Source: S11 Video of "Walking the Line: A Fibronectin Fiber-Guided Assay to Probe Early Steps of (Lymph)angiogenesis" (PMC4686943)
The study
The authors coat microcarrier beads with a confluent layer of endothelial cells, place them on manually pulled single fibronectin fibres lying on a transparent silicone sheet, and film how cells leave the beads, with or without growth factors.

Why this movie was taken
It is one of two examples used to look at pairs of neighbouring cells that have come from a bead and are on a fibre. The cells are primary human dermal microvascular lymphatic endothelial cells, with no VEGF-A added according to the matching figure legend. Cells and fibre are unlabelled; the image is phase contrast (10x objective), so grey levels report no marker. Single panel, with a cell-coated bead and a fibronectin fibre. Filming began after about 6 h of incubation of beads with fibres; one frame every 10 min, best-focused of four z-planes. The printed clock (hours:minutes) runs from 00:00 to 05:10. Scale bar 50 µm.

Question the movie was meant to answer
How do two neighbouring cells on the fibre move over time, relative to the bead and to each other, and does the spacing between them stay constant or change?

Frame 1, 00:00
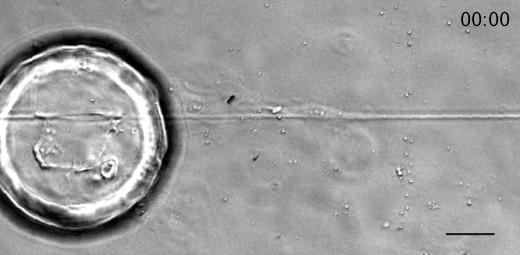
Lymphatic endothelial cells normally line lymphatic capillaries as a thin, joined sheet, and they leave that sheet to migrate when new vessels sprout. Here the confluent layer on the bead stands in for the parent vessel, and the fibronectin fibre offers a single adhesive track. Endothelial cells generally grip fibronectin through integrins such as α5β1, push a protrusion forward by actin assembly and pull the rear along by actomyosin contraction. A narrow fibre confines that cycle to one axis, so each cell can essentially only advance, pause or turn back. With no VEGF-A added, the movie probes basal motility, and whether neighbours keep their spacing, as they might if coupled by junctions or contact cues, or move independently.

After about 6 h with the fibre, emigration has already begun. A leading cell lies stretched along the fibre roughly 150 µm beyond the bead edge, its granular, nucleus-containing body thickening the track and tapering along it. A second, flatter cell appears to sit just outside the bead, with a faint oval nucleus and a thin margin spread beside the fibre. Their bodies are over 100 µm apart; whether thin processes connect them cannot be resolved. One frame cannot show direction of travel.

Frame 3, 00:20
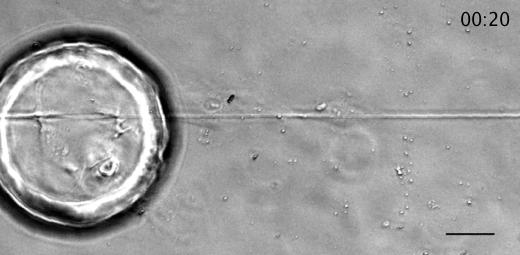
Both cells are migrating outward along the fibre at similar speeds, so their spacing is nearly unchanged. The follower's oval nucleus and the leader's granular body each advance about 20 µm in 20 min, roughly 1 µm/min, and their centres stay about 125 µm apart. This settles the direction left open earlier and shows basal motility without added VEGF-A. Matched steps fit coupling through thin processes, but two cells independently following the same track at similar speeds would look alike over so short a time.

The leader's rear probably retracts in a faster burst. A bright granule behind its body moves about 35 µm in the first 10 min, then only about 10 µm, closing up on the body, which looks more compact midway and flatter afterwards. If the granule is attached to the tail, adhesions there probably released and actomyosin drew it in. Cells on the bead also rearrange their edges and processes, though focus may exaggerate this.

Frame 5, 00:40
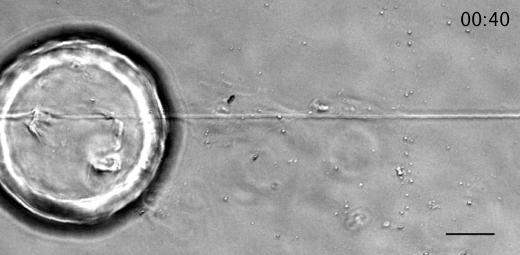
Outward migration continues but slows, and the pair keeps its spacing. The follower's nucleus advances roughly 10 µm, mostly in the first 10 min, and the leader's body moves a similar distance, leaving their centres about 130 µm apart. The bright granule at the leader's rear makes almost no net progress, so if it marks the tail, the earlier retraction has paused.

The follower is wider than its nucleus suggested. Faint edges now show on both sides of the fibre, and one converges onto the fibre just behind the leader. This is probably a thin lamella reaching forward, which brings the two cells close enough to touch, though better focus may also be revealing membrane already there. Contact could help match their speeds, but no junction can be resolved.

Cells at the bead–fibre interface keep reshaping: angular folds at two sites lengthen and reorganise, probably ruffling or contracting margins where cells grip the fibronectin. No third cell has clearly emerged along the fibre.

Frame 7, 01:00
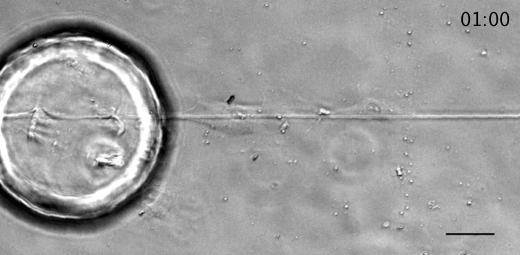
The pair keeps moving outward, and the leader speeds up again: its nucleus-containing body advances about 25 µm, against roughly 15–20 µm for the follower's nucleus. Their spacing widens slightly at most, to about 140 µm, close to the measurement error on such faint nuclei. The leader's bright granule makes essentially no progress, so the body is drawing away from it. If the granule marks the tail, the leader is stretching from a rear still anchored to fibronectin; a particle stuck to the fibre would look the same.

The follower is becoming more spindle-shaped. Its broad side margins draw in toward the fibre and taper back toward the bead, probably as actomyosin contraction pulls in lateral membrane. A small ruffle-like edge flickers along its lower front margin.

Under the bead, the strand linking the fibre to the bright fold loses its connection by 00:50, leaving a short hook, while the fibre bends more sharply farther back. Bead cells are probably pulling on it.

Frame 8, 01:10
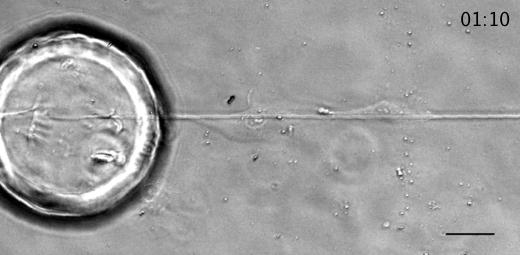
Both cells keep migrating outward. The follower's nucleus moves about 15 µm and the leader's body about 10 µm, so their centres close slightly, to about 130–135 µm. The small widening at 01:00 therefore did not last, which favours fluctuation around a roughly constant spacing.

The leader's body rises into a clear peak on the fibre, while its faint front taper seems to reach about 20 µm farther. The bright granule stays put, so the body is still drawing away from it. A tail held by adhesions would explain this, as would a particle stuck to the fibre.

The follower is not settling into the spindle shape suggested earlier. Its lower margin bows outward again and a curved edge stands up on the opposite side, probably lamellar protrusion beside the nucleus onto the silicone.

The bead shifts by a few micrometres while nearby debris stays still, and the fibre's sharp bend beneath it softens. Changing traction from bead cells probably contributes.

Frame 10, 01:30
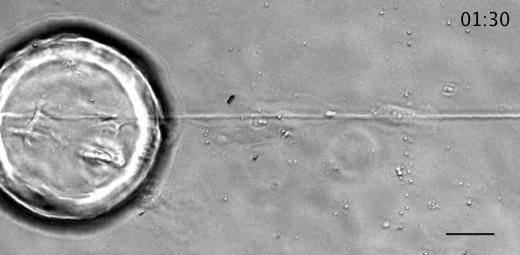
The leader keeps advancing while the follower nearly stalls, so their spacing opens modestly. The leader's body moves about 15 µm outward, whereas the follower's nucleus gains only about 5 µm, mostly before 01:20. Their centres are now about 140–145 µm apart, near the upper end of the range so far, so this may still be fluctuation around a loose spacing.

The leader's raised body flattens into a lens straddling the fibre with its nucleus inside, suggesting tension along the track. The bright granule creeps forward about 5–7 µm while nearby debris stays still, which supports attachment to the leader's rear, being dragged slowly, over a particle fixed to the fibre.

The follower loses its upright curved edge by 01:20 and lies as a thin, broad sheet on both sides of the fibre. Lateral spreading probably diverts protrusion from forward travel.

Under the bead, cells extend a fold backward and reshape the hook into an arched process, but no third cell emerges along the fibre.

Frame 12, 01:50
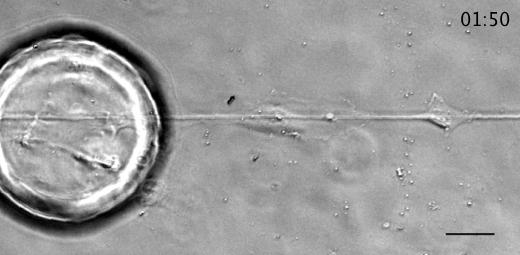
The pair now separates because the leader accelerates more than the follower. The leader's body advances about 20 µm by 01:40 and about 25 µm more by 01:50, roughly 2 µm/min, while the follower resumes at under half that speed, its nucleus gaining about 15–20 µm. Their centres are about 170 µm apart, beyond the earlier range, which argues against a tightly fixed spacing but cannot exclude weak or intermittent coupling.

The leader changes from a flat lens to a rounded granular body, then to a compact kite with an angular side process and a thick opposite edge. Release of rear adhesions followed by actomyosin contraction would explain both the speed and the compaction. The bright granule stays behind, so it is probably fibre-bound or a shed remnant rather than the leader's attached tail, as favoured earlier.

The follower remains broad, but one margin thickens into a long ridge. Under the bead, cells draw out a continuous strand between two folds as the fibre straightens, suggesting their pull has shifted from fibre to neighbouring cells.

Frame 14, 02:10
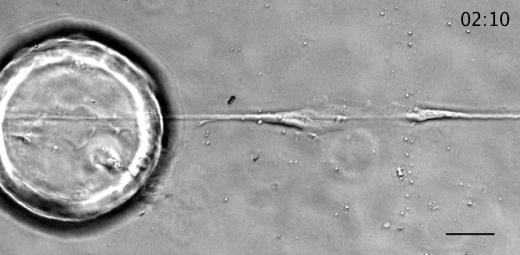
The pair closes again because the leader turns back while the follower surges. The leader's net progress stalls by 02:00 as it fans out beside the fibre; by 02:10 its body lies about 15 µm nearer the bead, with a blunt, granular end facing the follower and a long taper pointing outward. This suggests a polarity reversal, though recoil onto rear adhesions is possible. The follower's body advances about 25–30 µm, reducing the spacing from about 170 to roughly 130 µm. The 01:50 separation was therefore temporary, and spacing fluctuates.

The follower's scalloped margins at 02:00 collapse onto the fibre, leaving a long tail with a small hooked end and a flat fan ahead. Actomyosin contraction probably gathers the rear while the lamella extends. The fan may reach the leader, but contact is unresolved. The granule now moves about 10 µm outward, perhaps carried by this lamella.

Under the bead, cells lose the strand between folds, and one fold rounds into a compact mass, consistent with contraction after release.

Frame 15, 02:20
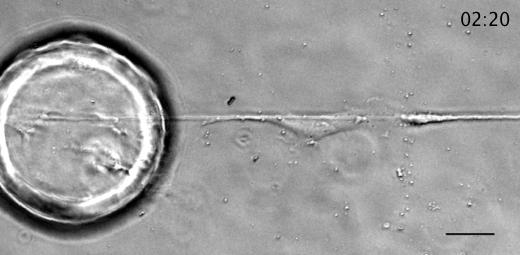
The pair draws closer still, because the follower keeps advancing while the leader edges back. The leader's blunt, granular end shifts another 5 µm or so toward the bead and its body flattens against the fibre. This continued backward movement favours a real reversal over a single recoil, although the slow pace could still be late rear retraction. The follower's body gains roughly 20 µm, bringing their centres to about 100–105 µm, the closest so far.

The follower's gathered body reopens into a thin triangular sheet bowed beside the fibre, its concave edges suggesting tension between anchored points. Its hooked tail gains only about 5 µm, so the cell is probably lengthening. The granule moves about 20 µm outward to where the sheet's margin meets the fibre, supporting transport by the follower. Faint membrane ahead nearly reaches the leader, but contact remains unresolved.

Under the bead, cells raise paired ridges flanking the fibre, possibly lamellar edges gripping it, and the compact mass loosens. No third cell has emerged.

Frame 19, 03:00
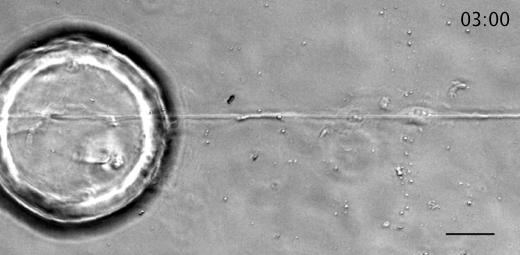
The follower closes on the leader in one burst and then stops, so their centres drop to about 65 µm, by far the closest yet. At 02:30 the follower first gathers into a dense spindle with a ruffle ahead and little net gain, consistent with contraction; by 02:40 it has reopened as a flat sheet with its nucleus about 35 µm farther out than at 02:20. That nucleus then stays put while the tail keeps coming in, about 35 µm overall, so rear retraction lags behind body movement. The leader makes little net progress: it opens a fan toward the follower at 02:40, spreads as a flat sheet by 02:50, and gathers into a low mound with a visible nucleus at 03:00. The reversal inferred earlier has therefore not become sustained return.

Their ruffled margins appear to meet or overlap beside the fibre at 02:50. Contact could have halted the follower, though no junction is resolved. The granule moves about 20 µm outward and then off the fibre, consistent with riding on this membrane.

On the bead, a fold extends toward the fibre until 02:50, then retracts. By 03:00 a small edge appears where the fibre leaves the bead, possibly a third cell's first protrusion.

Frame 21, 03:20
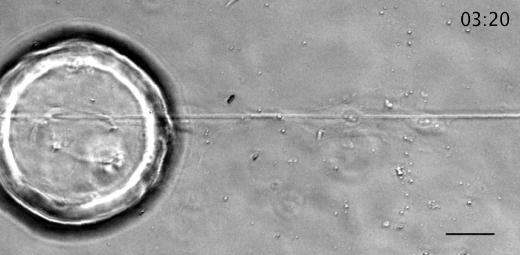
The two cells ease apart after their close approach: their centres reopen from about 65 to 75–80 µm. The leader contributes most, its nucleus moving roughly 8 µm outward by 03:10 and then holding, while the follower's nucleus drifts about 5 µm back toward the bead. These are small steps, but both nuclei are now sharp enough to measure well. Mild repulsion after contact could explain them, as could separate pauses in two spread cells; the cells have not strongly turned away from each other.

The leader's mound flattens and its nucleus slips to one side of the fibre, so the cell probably grips the silicone as well as the fibronectin. The follower keeps thin, ruffled membrane beside the fibre, and its thick tail thins with only about 5 µm of net retraction.

At the bead exit, a faint edge now runs a short way beside the fibre, strengthening the case for a third cell's protrusion, though no body has emerged. Under the bead, cells draw a thin strand from the fold toward a new bright spot, probably a newly anchored process.

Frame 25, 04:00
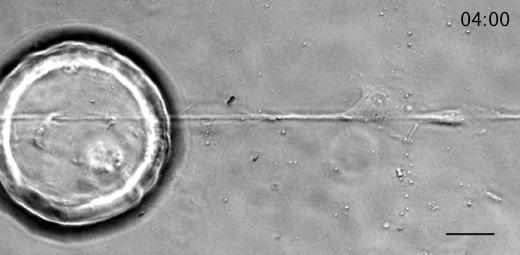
The pair resumes outward migration with the follower moving first. After a pause to 03:30, the follower's nucleus advances while the leader's stays nearly still, narrowing their spacing to about 65 µm at 03:40. The leader then accelerates, reaching roughly 2 µm/min by 04:00 and restoring about 75 µm. Each gains about 25 µm, so spacing flexes and recovers. Contact from behind could have prompted the leader, but independent restarts would look alike.

The leader gathers into a narrow spindle on the fibre with faint membrane ahead, consistent with rear contraction and renewed protrusion. The follower's nucleus slides nearly 20 µm sideways off the fibre within a concave-edged sheet, probably gripping the silicone while its long tail holds the fibre. The granule moves outward with the cells, again suggesting it rides on membrane.

A third cell is now leaving the bead. A faint oval body, probably its nucleus, appears beside the fibre just beyond the bead at 03:40–03:50 and moves about 10 µm outward by 04:00, while a thin lamella arches from the bead to near the rear end of the follower's tail. Under the bead, the strand and its bright spot are drawn in by 03:40, so that process was not stably anchored.

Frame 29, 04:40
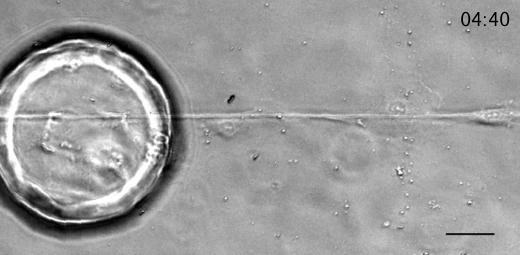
The pair migrates in step, then separates because the leader keeps going while the follower stops. Until 04:20 both nuclei advance about 25 µm, staying roughly 75 µm apart. The leader then gains another 15–20 µm as a tapered body on the fibre, while the follower's nucleus slips back about 5 µm and holds, opening the gap to nearly 100 µm. Tight mechanical coupling would not allow this, though loose or intermittent contact remains possible.

The follower swaps its concave-edged triangle for a thin, flat sheet with a faint margin ahead, probably losing its rear tension after adhesions released and spreading on the silicone. Its thick tail shortens from the rear: the bead-facing end is drawn outward by roughly 40–50 µm, leaving thin fibre behind it, while a small prong where the tail joins the sheet creeps only 10–15 µm. Rear retraction therefore continues after the nucleus stops.

The third cell has now clearly emerged. Its oval nucleus advances about 20 µm beside the fibre and is sharp by 04:40, about 60 µm from the bead, with thin membrane spread on both sides of the track and its front margin well short of the follower's tail.

Bead cells below the fibre's exit form rounded, bleb-like bulges of uncertain cause.

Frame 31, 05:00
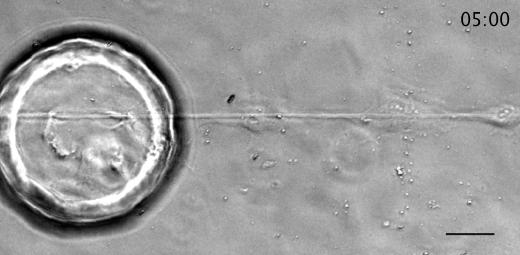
The third cell now joins the traffic along the fibre while the original pair spreads slightly further apart. The leader's nucleus advances about 10 µm by 04:50 and then nearly pauses, as its tapered body gathers into a compact bulge around a distinct nucleus, consistent with rear contraction. The follower makes almost no net progress: granules spread forward within its body and stay there, while a small ruffle ahead below the fibre at 04:50 is lost by 05:00. Their centres are now about 105–110 µm apart. The follower therefore probably still protrudes but fails to stabilise the advance, ending as a two-ended triangle.

The third cell's nucleus moves roughly 25 µm outward, mostly after 04:50, and shifts from beside the fibre onto it. The prong ahead of it gains only about 5 µm and by 05:00 forms the rear corner of the follower's triangle, where its margin meets the fibre. The tail behind that corner keeps thinning and shortening, so the follower is still gathering its rear as the third cell comes up behind.

On the bead, the bulges have largely subsided, favouring transient blebbing, and a fold below the fibre spreads into a ruffled crescent. The bead itself creeps about 4 µm outward along the fibre while debris stays still, possibly pulled by its cells.

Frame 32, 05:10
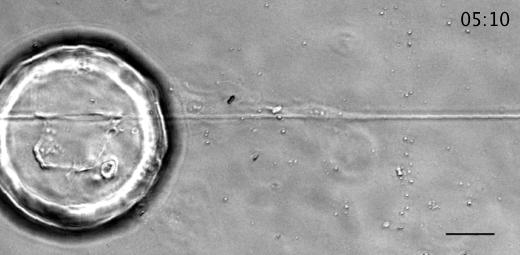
No new behaviour of the cells is recorded here. The final image matches the opening one in every cell, bead fold and piece of debris, with only the clock changed, so it is the first image repeated. The flat cell near the bead is the follower before it set out, and the granular body farther along the fibre is the leader at its starting position; neither a return to the bead nor a loss of cells from the fibre has occurred. Another movie of a cell pair from the same study ends on its opening image in the same way.

This step therefore gives no position, speed or spacing for the pair, and what the cells did after 05:00 is not shown. At 05:00 the leader was farthest out with the follower stalled behind it and a third cell coming up the fibre from the bead, so emigration was still under way. Up to then the pair's spacing fluctuated between about 65 and 170 µm. It was not constant, which favours loose or intermittent interaction, or independent movement, over rigid coupling.

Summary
Lymphatic endothelial cells leave the confluent layer on the bead and crawl along the fibronectin fibre without added VEGF-A. Their motion fits cycles of protrusion, adhesion and actomyosin contraction, though no molecules are labelled. From 00:00 to 01:30 leader and follower move outward, at roughly 1 µm/min on average. The leader surges by 01:50, then stalls and edges back (02:00–02:20) while the follower catches up, ending with a burst of about 35 µm between 02:20 and 02:40. Their membranes seem to meet at 02:50, and both pause. Outward migration resumes after 03:30; the follower stops after 04:20, though its tail keeps shortening, while the leader continues. A third cell's nucleus appears just beyond the bead at about 03:40–03:50, is clear by 04:40 and moves onto the fibre by 05:00. Bead cells repeatedly remodel folds and strands throughout, and the bead itself creeps: about 10 µm sideways in the first 70 min, then, after a slight retreat, about 17 µm outward along the fibre between 01:50 and 05:00. Traction by its cells is a likely cause.

The image at 05:10 is the first image repeated under a later clock, so usable evidence ends at 05:00.

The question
Both cells move away from the bead, but in spurts. By 04:00 the follower's nucleus has travelled about 190 µm and the leader's body about 140 µm, so the follower gains ground; by 05:00 most of that gain is lost (about 210 against 190 µm). The bead's own net outward shift, under 10 µm, is small beside this. Their spacing changes: about 125–145 µm until 01:30, 170 µm at 01:50, 130 µm at 02:10, 100–105 µm at 02:20, 65 µm at 03:00, 75 µm at 04:00 and 105–110 µm at 05:00. Their order never switches. The movie clearly shows that this pair's spacing varies, with 01:50, 03:00 and 05:00 most telling. It only partly addresses why: junctions and thin processes are unresolved, and one pair cannot separate loose coupling from independent movement. The 05:10 frame must be excluded.

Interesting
1. The follower halts as the margins seem to meet (02:40–03:00), and the leader later restarts outward. This could be contact inhibition followed by contact-stimulated movement. Confidence is low: one encounter, with a delayed restart, and the follower drifts back only about 4 µm, whereas neural crest cells showing contact inhibition on fibronectin lines repolarise fully and part [PMC3773336]. Test by labelling membrane and VE-cadherin, scoring many encounters against solitary cells, and blocking VE-cadherin.

2. Cells alternate between compact spindles on the fibre (leader, 02:10; follower, 02:30) and sheets spread beside it (follower, 04:00, nucleus off the fibre). The shape changes are clear; grip on silicone is probable. The follower also advances while spread, so spreading need not mean stalling. Test by passivating the silicone, imaging paxillin and actin, and inhibiting myosin II.

3. A bright granule lags behind the leader, then moves outward with the follower's membrane from about 02:10. It may be a shed remnant or debris picked up by the follower. Transport is moderately likely; its origin is unknown. Test with differently coloured membrane labels in neighbouring cells and inert beads placed on the fibre.

